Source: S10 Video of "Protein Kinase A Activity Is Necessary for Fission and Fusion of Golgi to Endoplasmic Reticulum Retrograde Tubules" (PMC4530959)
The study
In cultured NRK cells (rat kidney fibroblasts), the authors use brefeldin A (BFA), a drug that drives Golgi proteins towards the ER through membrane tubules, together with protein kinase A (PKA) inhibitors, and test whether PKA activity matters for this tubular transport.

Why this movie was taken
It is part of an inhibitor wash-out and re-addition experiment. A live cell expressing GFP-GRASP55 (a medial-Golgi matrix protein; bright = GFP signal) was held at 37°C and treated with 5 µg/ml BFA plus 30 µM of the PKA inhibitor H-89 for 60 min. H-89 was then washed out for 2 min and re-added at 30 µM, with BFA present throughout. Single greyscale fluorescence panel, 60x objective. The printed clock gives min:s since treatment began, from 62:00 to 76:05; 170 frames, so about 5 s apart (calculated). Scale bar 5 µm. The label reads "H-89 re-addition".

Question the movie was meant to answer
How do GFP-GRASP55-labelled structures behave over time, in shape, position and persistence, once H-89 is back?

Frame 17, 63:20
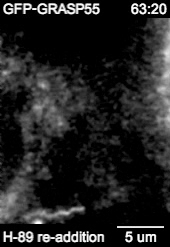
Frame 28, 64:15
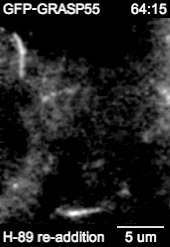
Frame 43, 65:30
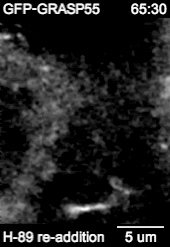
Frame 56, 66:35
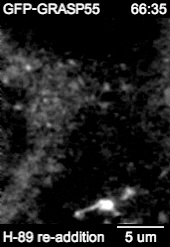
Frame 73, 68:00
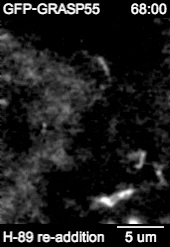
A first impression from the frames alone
Tubule lifetime may depend on location: brief in the haze, long-lived in the dim gap. Frames: the wavy, beaded tubule crossing the haze at 63:10 and the curved one at 66:20 each appear in a single frame. The lower remnant and the upper tubules, in the dim gap or along the margin, can be followed for minutes. Established: BFA tubules empty rapidly once they fuse with the ER. Inference: if the haze marks ER-rich or thick cytoplasm, the brief tubules may be the only fast absorption events here, and persistence elsewhere may reflect little ER contact rather than H-89. Against this, the small inward tubule survives from about 72:15 to beyond 74:00 in or beside the haze, and a thick region also lets tubules leave focus sooner.

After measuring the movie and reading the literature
Tubule lifetime by location is not established
Two cut Golgi tubules each show clearly for only one 5-second frame over the hazy part of one cell, but tubules in the dim area also leave their place within one frame and one tubule lasts over two minutes in or beside the haze, so this film does not show that location sets tubule lifetime.

In this cell, Golgi tubules broke free during a two-minute washout of H-89, and the drug was then returned. Do free tubules over the GRASP55 haze vanish sooner than those in the dim gap or on the margin, as they might if nearby ER absorbs them?

The tests that would decide it, an ER marker and depth, cannot be run on this film. The two events behind the idea are real: the tubules at 63:10 and 66:20 stand 7-9 standard deviations above their own footprints in other frames. For 0 of 2 was a continuation found, and no whole-field focus change accompanied either loss. That counts against simple focus wander and leaves movement of the single tubule, or absorption.

The rule built on them is not established. One apparent tubule moving from margin to gap leaves its position empty within a frame at 6 frames, so a one-frame sighting at a place is not a one-frame life. Footprints empty by the next frame in 14/108 detections in the dimmest zone and 2/17 in the brightest haze. One inward tubule stays in or beside the haze from 72:10 to about 74:40. Lifetime does not correlate with haze brightness. For the idea: one-frame tracks are commoner in haze, 4/5 to 8/11 against 8/28 to 15/39, with Fisher p below 0.05 in 4 of 8 settings after one tubule was added by hand. The haze tracks are few and include fragments and other objects. Pasted tubules are recovered similarly in both zones, so poor visibility is not the reason.

Absorption is not shown. No local rise follows either loss, though fast dilution through the ER would escape this test. In one episode two tubules faded and returned a frame later, while the lower remnant dimmed little, so vanishing need not mean fusion. My preferred reading, individual motion sampled every 5 s in one plane, is about 60% likely and is inferred for the two haze events. Time is a further confound: the brief tubules are early, the survivor late.

The four other films opened cannot settle it. The paper already reports that cut tubules in this film move in any direction, pause, collapse and re-emerge, and reads this as inhibited fusion. Fig 9B omits both haze events; Fig 8 and S13 do not address location. What remains new is a weak, untested trend in one cell.

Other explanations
1. Fast absorption into the ER in the haze (about 20%). FOR: 2 of 2 brief haze tubules are gone in 5 s with no general focus change and no found continuation. AGAINST: ring signal changed -1.7 at 15->16 and +1.8 at 53->54 (frame-to-frame SD 4.5), where full retention within about 8 px would give +15.9 and +15.3. That excludes only slow local spread; fast spread would be too dilute to see. 1 tubule persisted in or beside the haze.
2. Whole-field focus wander at frames 15 and 53 (about 5%): tested, not seen.
3. Thicker cytoplasm in the haze lets single tubules leave the plane sooner: compatible with the best explanation, not separable without z.
4. Time, not place (about 10%): the brief haze tubules are early (63:10, 66:20), the haze survivor late (from 72:10), so inhibitor build-up could mimic a place effect. AGAINST: the lower remnant already persists from about 63:35.
5. Noise or poor visibility in haze (under 5%): z 7.4-8.7 and similar recall in both zones.

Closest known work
Nearest, opened: PMC4530959 (the source). Same movie; reports mobility, pausing, collapse and persistence of cut tubules. Not in the passages read: lifetime against location. PMC4976911 (opened in passages): p115 tubules in HeLa, some long-lived, some mobile, one moving to the periphery until it vanished; different marker, no PKA inhibitor, no ER-density test. PMC4213061 (search abstract only): PLD2 and Golgi tubule formation, not location. Lippincott-Schwartz 1989 is cited in PMC4976911 for Golgi-to-ER redistribution in BFA; not opened. A search on carrier lifetime and ER contact found no match in the results shown. Left as new: only an untested, weak post hoc trend in one cell.

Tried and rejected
Temporal-median background was contaminated by long-lived tubules and gave weak positive correlations (not significant); replaced by a tubule-masked haze map. A first version returned no output. Repeated frames: none found. Display/bleaching: mean signal falls 34 to 22 and bright remnants saturate, so absolute brightness was not compared. Local-spread test: no rise, low power. Whole-field focus shift at frames 15 and 53: tested on request for this revision, not seen; the one large step (lower box, z 4.9 at 15->16) is the lower tubule entering that box. Linking gates 8-60 px and haze cut-offs 25 and 35 all reported.

